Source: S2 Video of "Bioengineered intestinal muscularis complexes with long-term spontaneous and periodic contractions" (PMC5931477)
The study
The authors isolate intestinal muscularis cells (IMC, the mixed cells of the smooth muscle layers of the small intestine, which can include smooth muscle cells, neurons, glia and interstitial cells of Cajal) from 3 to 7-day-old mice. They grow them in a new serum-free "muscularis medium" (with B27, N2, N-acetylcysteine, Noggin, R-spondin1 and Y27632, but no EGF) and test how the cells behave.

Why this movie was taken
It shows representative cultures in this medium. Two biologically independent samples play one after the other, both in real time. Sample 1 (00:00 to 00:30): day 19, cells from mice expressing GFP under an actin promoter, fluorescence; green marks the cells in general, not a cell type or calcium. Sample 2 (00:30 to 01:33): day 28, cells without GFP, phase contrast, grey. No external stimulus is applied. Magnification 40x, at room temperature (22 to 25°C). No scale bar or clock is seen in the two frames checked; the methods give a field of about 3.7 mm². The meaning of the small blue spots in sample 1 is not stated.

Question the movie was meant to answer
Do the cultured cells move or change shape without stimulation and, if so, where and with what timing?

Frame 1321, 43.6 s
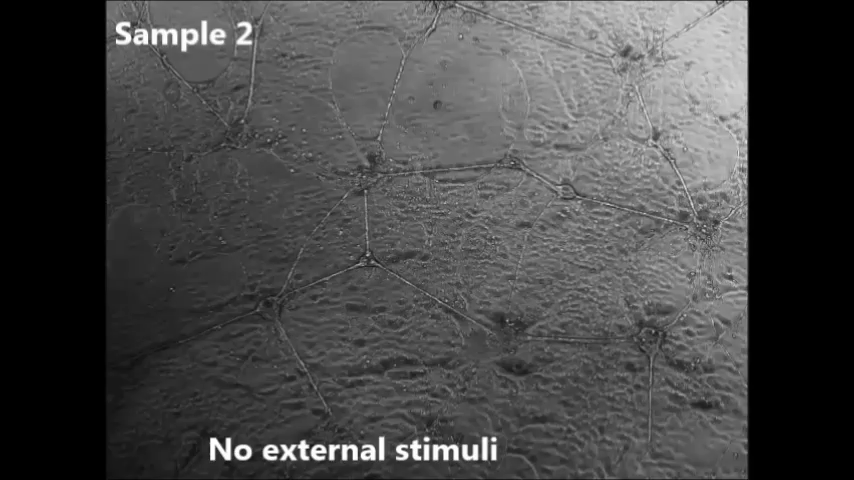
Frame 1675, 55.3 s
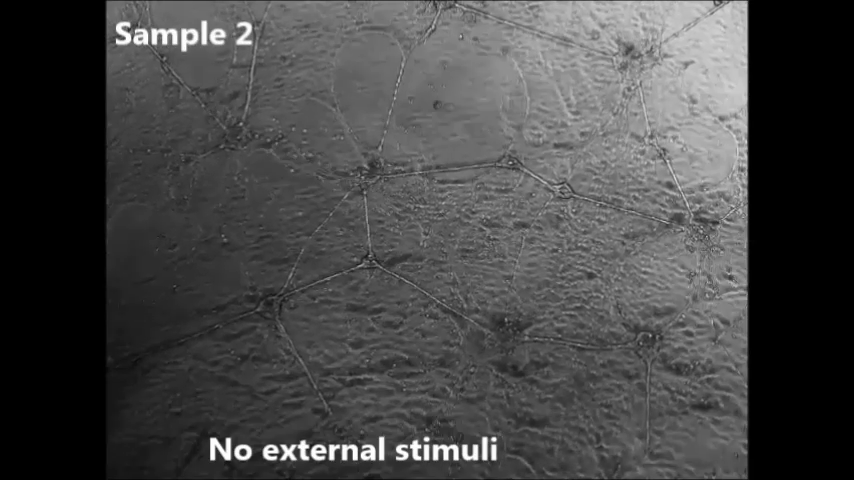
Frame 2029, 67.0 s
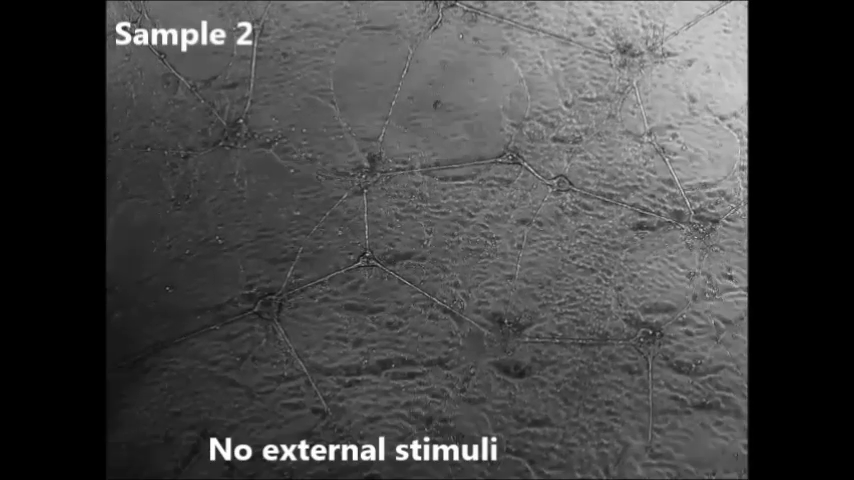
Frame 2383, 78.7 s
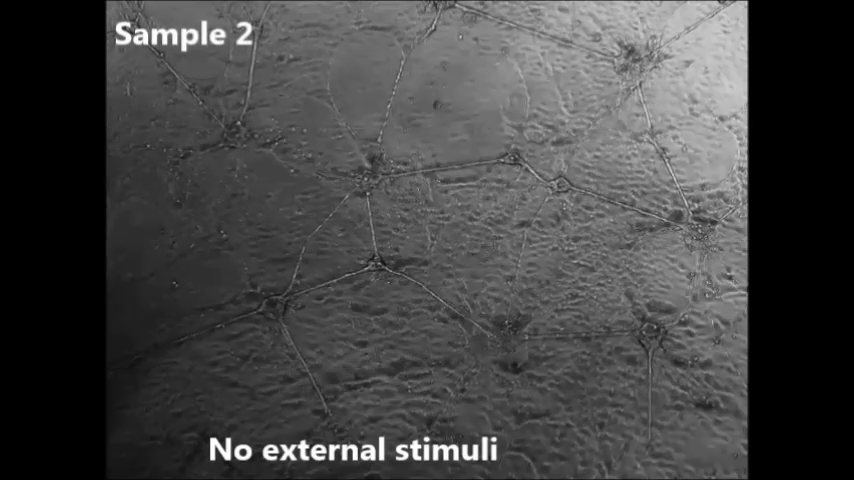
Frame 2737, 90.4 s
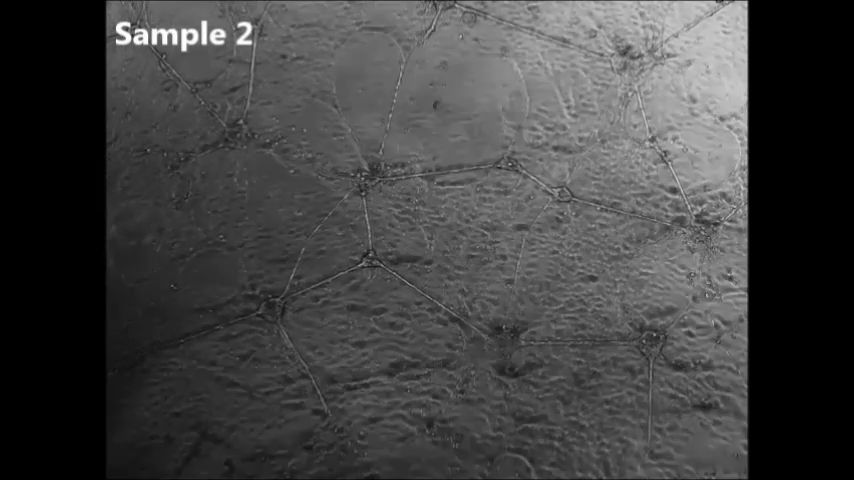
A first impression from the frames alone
The shared 2.2 s tempo is irregular, and the shortest intervals fall where the contracting territory switches. Frames, as beat times logged in the notes: intervals range from about 1.6 to 3.2 s. Two of the shortest separate beats in different places: 45.8 s (lower-middle node) to 47.4 s (paired upper nodes), and 91.3 s (short upper cord) to 93.0 s (long right cord). The gap from 56.3 to 59.5 s is about one and a half cycles, not two, so one dropped beat does not explain it. The long regular run (70 to 84 s) is the one in which nearly the whole network moves together. Inference: sample 2 may contain two or more local pacemakers that are loosely synchronised and sometimes lock, rather than one clock with changing recruitment. This challenges my own earlier reading.

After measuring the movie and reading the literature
Unsynchronised beats share one cultured muscle network
In one dish of mouse gut muscle cells, four of nine tracked spots drifted steadily out of step with the most regular spot, beating at about 1.85 or 2.3 seconds against its 2.14, so the network did not follow a single beat.

What cannot be tested here comes first: this film has no calcium signal and no cut or blocked connection, so the source of each rhythm is unknown. What can be tested is whether all sites share beat times, and in this one sample they do not.

I measured how much each of ten knots shrinks over time. A top-right knot beat 27 times at 2.14 s with 4% interval variation and one missed beat. A left knot ran faster, about 1.84 s, for the first half: 17 of its 19 intervals were shorter than the shortest interval of the top-right knot. Three right-hand and lower knots worked in bouts at about 2.3 s. Mean brightness in the same places gives matching periods for five knots, though left-knot texture disagrees in the later half and some other knots are inconsistent.

Against the top-right knot, four of nine others slip steadily. In the stretch that looked locked, two of them fall later at 8 of 8 successive steps, from about half a second ahead to a second behind. Two of nine mostly keep time with it, one is doubtful and two have too few beats. So part of the field does share a rhythm.

The reader's examples do not carry the argument: 0 of 3 show two clocks by themselves. The 1.6 s gap at 45.8 to 47.4 s is real but compares two sites while a third beats normally through it. The gap after 56.3 s mixes rhythms, and the top-right knot there drops one beat. Pooled within the right and lower group, beats are regular (1.9 to 2.6 s), so one clock with changing recruitment may hold inside that group.

Several tests went against the wider reading. Beat times at most knots are no more clock-like than their shuffled intervals, and coherence with the top-right knot is mostly not above chance. 'Loosely synchronised' and 'sometimes lock' are therefore unproven; a slower drift near the phase crossing is only a hint. By period, the pattern did not repeat in 2 of 2 other cultures measured, though one has rare large events off its main rhythm.

The paper gives each cluster a period, pools them in histograms, calls contraction coordinated and shows calcium passing between spots. Phase slip and dropped waves between intestinal oscillators are known in the intact gut. What is left as new is a measured slip between sites in one cultured network. Longer calcium films at this field, with a cord cut midway, would tell independent from weakly coupled territories.

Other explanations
1. One clock with changing recruitment. For: sites in the right/lower group share beats and skip whole cycles; G and A mostly follow F; the 1.6 s gap sits inside a regular E train. Against: J and I lags rise at 8 of 8 steps; 17 of 19 early H intervals are shorter than any F interval. Likely true inside the group; 15% for the whole field.

2. Conduction delay. For: C/D and I lag J/E by 0.4-0.9 s on some beats; Fig 4E shows calcium arriving spot by spot. Against: a fixed delay cannot accumulate; a progressively lengthening delay could mimic part of the J-F drift but not a lag that changes sign from -0.5 to +1.0 s, nor H. It explains the 'short intervals'.

3. Elastic pulling. For: B and H are stretched when the group contracts, which distorts their later traces (H after 69 s especially). Against: F, B, H pulse when the group is quiet. It may hide F's missed beat near 57 s. B or H may still be driven from elsewhere, including off-field.

4. Tracking, compression or sampling artefact. Against: F, B, H, J and E keep their periods in ROI brightness; cell-poor tiles move about 0 px. For: cell-poor patches still carry a weak 2.0-2.3 s brightness component. About 5%.

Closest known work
PMC7494877 (opened, passages), nearest: in intact small intestine, coupled ICC oscillators desynchronise where coupling is low, with frequency steps, dropped waves and a phase difference that grows slowly then quickly. Same: unequal periods, phase slip, dropped beats. Differs: whole organ with a frequency gradient, not a dissociated, regrown 2D culture.
PMC6131399 (opened, passages): cultured intestinal muscle with ICC; an earlier network gives earlier coordinated pacemaker activity. No within-field multi-period analysis in the passages read.
PMC4740389 (not opened; abstract in search): weakly coupled oscillator model of the ICC network with noise in coupling and natural frequency.
PMC5931477 (source, opened): period per cluster, coordination stated, calcium propagation.
Left as new: only the measured phase slip between sites within one cultured network, in one sample.

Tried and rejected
Displacement clustering: sign confounded by pulling, replaced by local area shrinkage. Shuffled-interval test of clock-likeness: failed for F (p=0.38), H (0.46), J, I, E, A, C, D; passed for B (0.045) and G (0.020), uncorrected. Phase-locking to F: not shown for most sites. 'The network locks at 70-84 s': rejected as stated, J/E/I drift through F. '56.3 to 59.5 s is not one dropped beat': rejected for F. Repeat in S9 and S10: not found by period. Not run: phase-drift analysis in S9/S10, full-frame-rate tracking, measurement of S13. Not possible from these films: calcium at this field, cutting a cord, gap-junction block.

